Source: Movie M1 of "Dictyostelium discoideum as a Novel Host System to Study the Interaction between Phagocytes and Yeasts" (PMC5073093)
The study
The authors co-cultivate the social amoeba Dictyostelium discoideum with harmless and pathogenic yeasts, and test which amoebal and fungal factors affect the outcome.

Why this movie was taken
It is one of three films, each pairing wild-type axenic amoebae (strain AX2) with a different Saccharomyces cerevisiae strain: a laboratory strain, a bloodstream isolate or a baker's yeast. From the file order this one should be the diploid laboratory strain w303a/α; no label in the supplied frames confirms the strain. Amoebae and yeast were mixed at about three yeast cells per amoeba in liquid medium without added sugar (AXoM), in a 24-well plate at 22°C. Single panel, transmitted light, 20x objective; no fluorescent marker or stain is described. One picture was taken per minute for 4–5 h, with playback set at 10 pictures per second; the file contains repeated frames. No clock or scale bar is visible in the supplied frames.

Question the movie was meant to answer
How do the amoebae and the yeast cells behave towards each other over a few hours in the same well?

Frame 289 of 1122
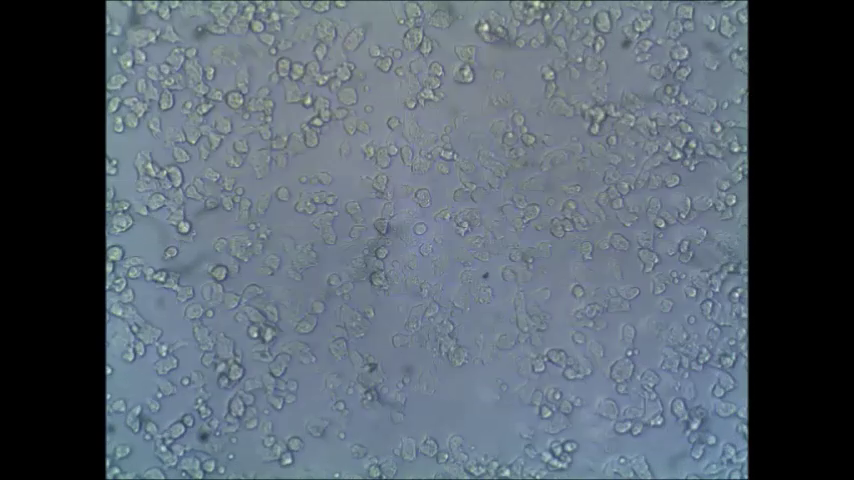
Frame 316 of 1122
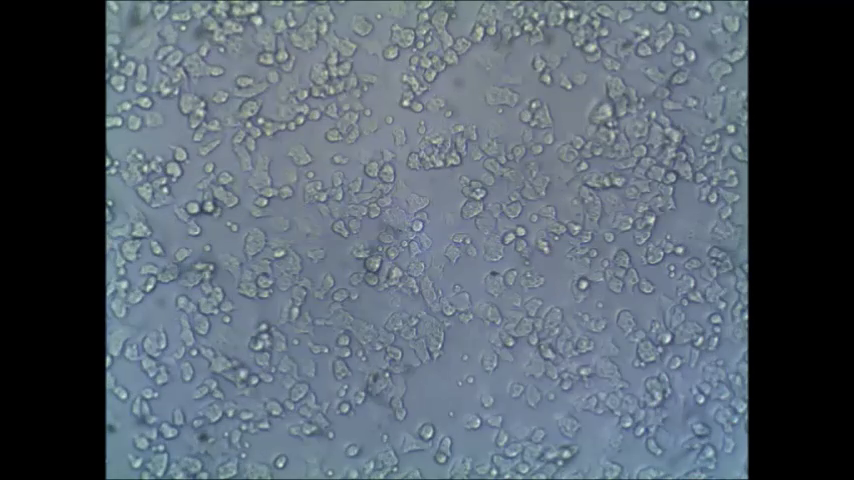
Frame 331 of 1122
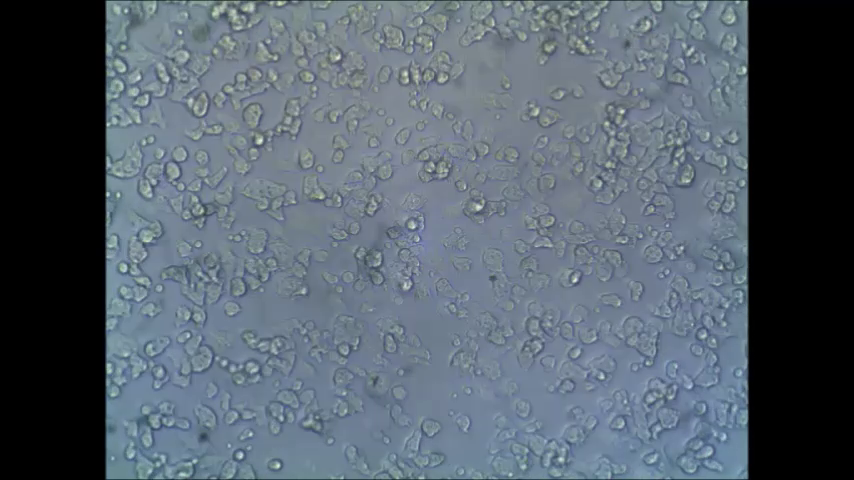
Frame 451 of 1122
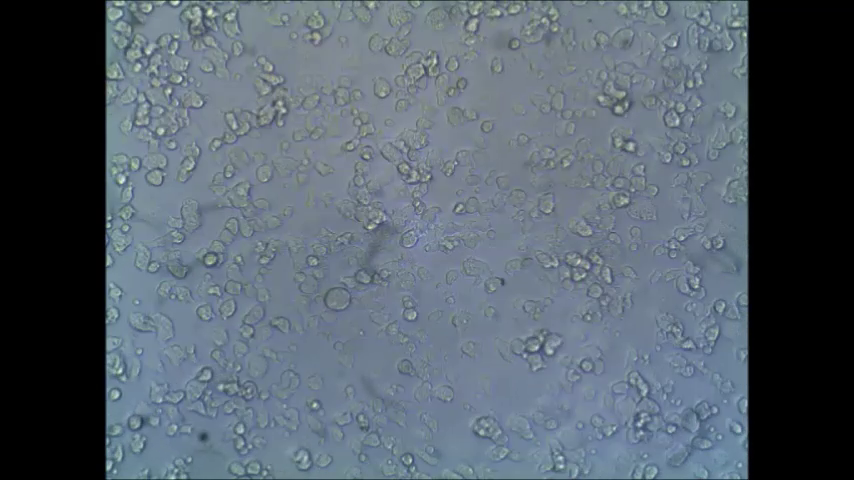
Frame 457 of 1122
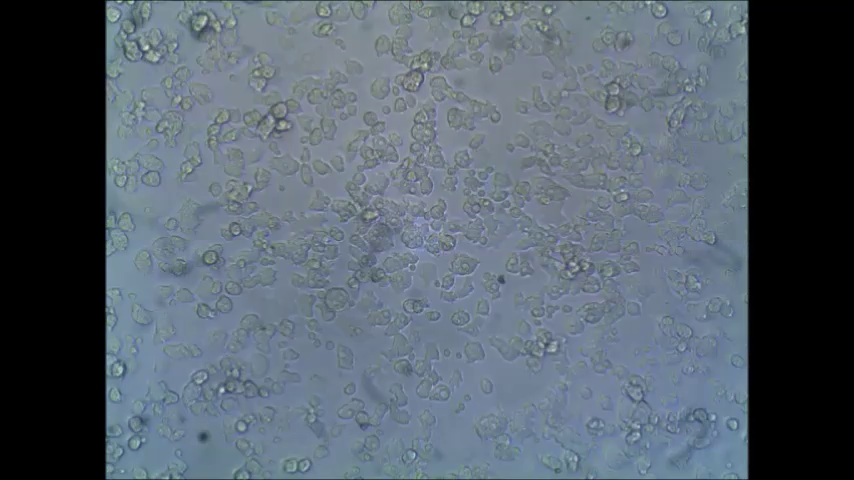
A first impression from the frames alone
A row of bead-like, nearly yeast-sized bodies lies where the first lasting amoeba knot later forms. Seen: around frames 316-331 a line of small bright round bodies links several amoebae. By frame 352 amoebae surround a similar string at nearly the same place. From about frame 384 to 480 a compact knot occupies that site, while most nearby amoebae crawl singly. The notes treated the row and the knot as separate events; their shared position suggests the row seeded the knot. Inference: yeast held on several amoebae at once could bridge them, making clumping a result of incomplete phagocytosis. Weakness: the beads could be small rounded amoebae, and the frames between the sampled ones were not tracked bead by bead.

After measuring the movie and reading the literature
Bead rows do not generally foretell amoeba clumps
A short row of small round bodies did lie where amoebae later clumped, and some of it may have joined the clump, but 25 such rows counted in this film did not foretell clumps better than equally crowded places, and this clump was not the first.

Untested first. No stain shows whether the beads are yeast or whether several amoebae hold them, and no film lacks yeast. Cause and mechanism cannot be tested here. The test that could be run, whether rows foretell clumps, came out against the claim.

What is seen. The film has 300 real pictures, about one per minute. Near the upper left, small bright round bodies gather into a row at frames 303-315. By 319-323 it has broken; a shorter string and an elongated body remain at 327-345. Amoebae from the left and above touch loosely at 353-375, loosen at 389-393, and make a compact pile from about 397 to 487. The shared position is real. The row is shorter-lived and slightly earlier than stated.

What the bodies are. Their ring radius is 5.06 px against 4.1-4.5 px for isolated round bodies. They may be yeast, with the measurement inflated by crowding, or small rounded parts of amoebae.

Did the row seed the knot? One elongated body can be followed, with moderate confidence, from 327 into the edge of the pile. The left half of the row dispersed or was lost, and other amoebae came from elsewhere. It was also not the first lasting pile: another at about (445,165) was there by 299-307 and lasted to about 445.

Rows not picked for their outcome. Of 25 rows in the second field, 3 or 4 (two versions of the score) ended above the 90th percentile of later clumpiness among equally crowded places; 2.5 are expected by chance. The mean was 53-54, with an error of 6. The target ended at the 99th. Body density adds nothing to crowding as a predictor (partial correlation 0.02). The row finder admits accidental alignments and found the target in one of five pictures, so a weak effect remains possible.

Other movies. In Video3, 13 of 108 rows ranked above the 90th percentile, mean 52. Video2 gave one row and cannot be tested.

Source and literature. The supplement already reports that amoebae in M1 aggregated, and suggests starvation. Figures 3 and 4 show uptake and survival, not clumps. The nearest paper opened, PMC3022777, shows Dictyostelium stalling on, severing or releasing budded yeast, so incomplete uptake is known. Eight searches found no yeast-bridged clumps.

Conclusion. The sight is partly confirmed; seeding is not supported. Most likely this is a coincidence picked out of a crowded, progressively clumping field. Bridging in this single knot is about 10% likely.

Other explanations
1. Yeast bridging in this one knot (about 10%). For: yeast-like size, partial physical continuity at 327-383, small bright bodies among amoebae of the pile at (445,165) in 269-293, and the target's 99th-percentile rank. Against: 25 rows here and 108 in Video3 do not foretell clumps on average; most of the row breaks up within minutes; other amoebae join from elsewhere. 2. A seeding role for something else in the row, such as small rounded or fragmented amoebae that stuck (about 10%). For: ring radius above isolated bodies, beads seeming to merge into elongated amoeba-like bodies at 319-345. Against: bright, round and sharp-edged, within yeast range. Whether the beads are yeast or amoeba parts is itself undecided and is also open under the coincidence reading. 3. Focus or compression artefact (about 5%). For: focus shifts at 289-299, 319-327 and near 503. Against: the row is in several consecutive unique pictures and the knot in many.

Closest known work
Nearest opened: PMC3022777 (passages). Same: Dictyostelium (AX2-214) with living budded yeast; uptake stalls at the neck and ends in severing, full uptake or release, so incomplete phagocytosis is established; its introduction cites pairs of macrophages pulling one erythrocyte into a string. Different: no amoeba clumping through shared yeast in the passages read. PMC5073093 (source, opened): same film, aggregation reported and put down to putative starvation; no row or bridge. PMC5900056 (opened by keyword only, no match for cluster, clump, aggregate or transfer): Cryptococcus escape from Dictyostelium. PMC1790701 (passages read): D. caveatum eats other amoebae; a different prey. Eight searches gave no paper on yeast bridging as a cause of Dictyostelium clumps; that is not proof of absence. Left as new: only an unproven single-case suggestion.

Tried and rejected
Measurements against my negative reading: the target row ranks 99th; rows above the 90th percentile are 3-4 of 25 against about 2.5 expected; early body density correlates with later texture outside the shift null (0.18 and 0.21), until texture is removed; at lags of 1-4 pictures Video3 rows average 57 (s.e.m. 3), slightly above chance, fading to 51-52 later. Weaknesses: the row test has no independent positive control apart from the target row, and its texture score is a proxy for clumps; texture at 361-387 does predict texture at 397-445 (r 0.48). The finder gives about 1.0 row per picture against 0.4 with jittered positions, so many rows may be accidental; some rows overlap in place and time and are not independent. Amoeba segmentation failed, so there is no measured amoeba size to compare. The first three-movie run gave no output; rerun in checks.

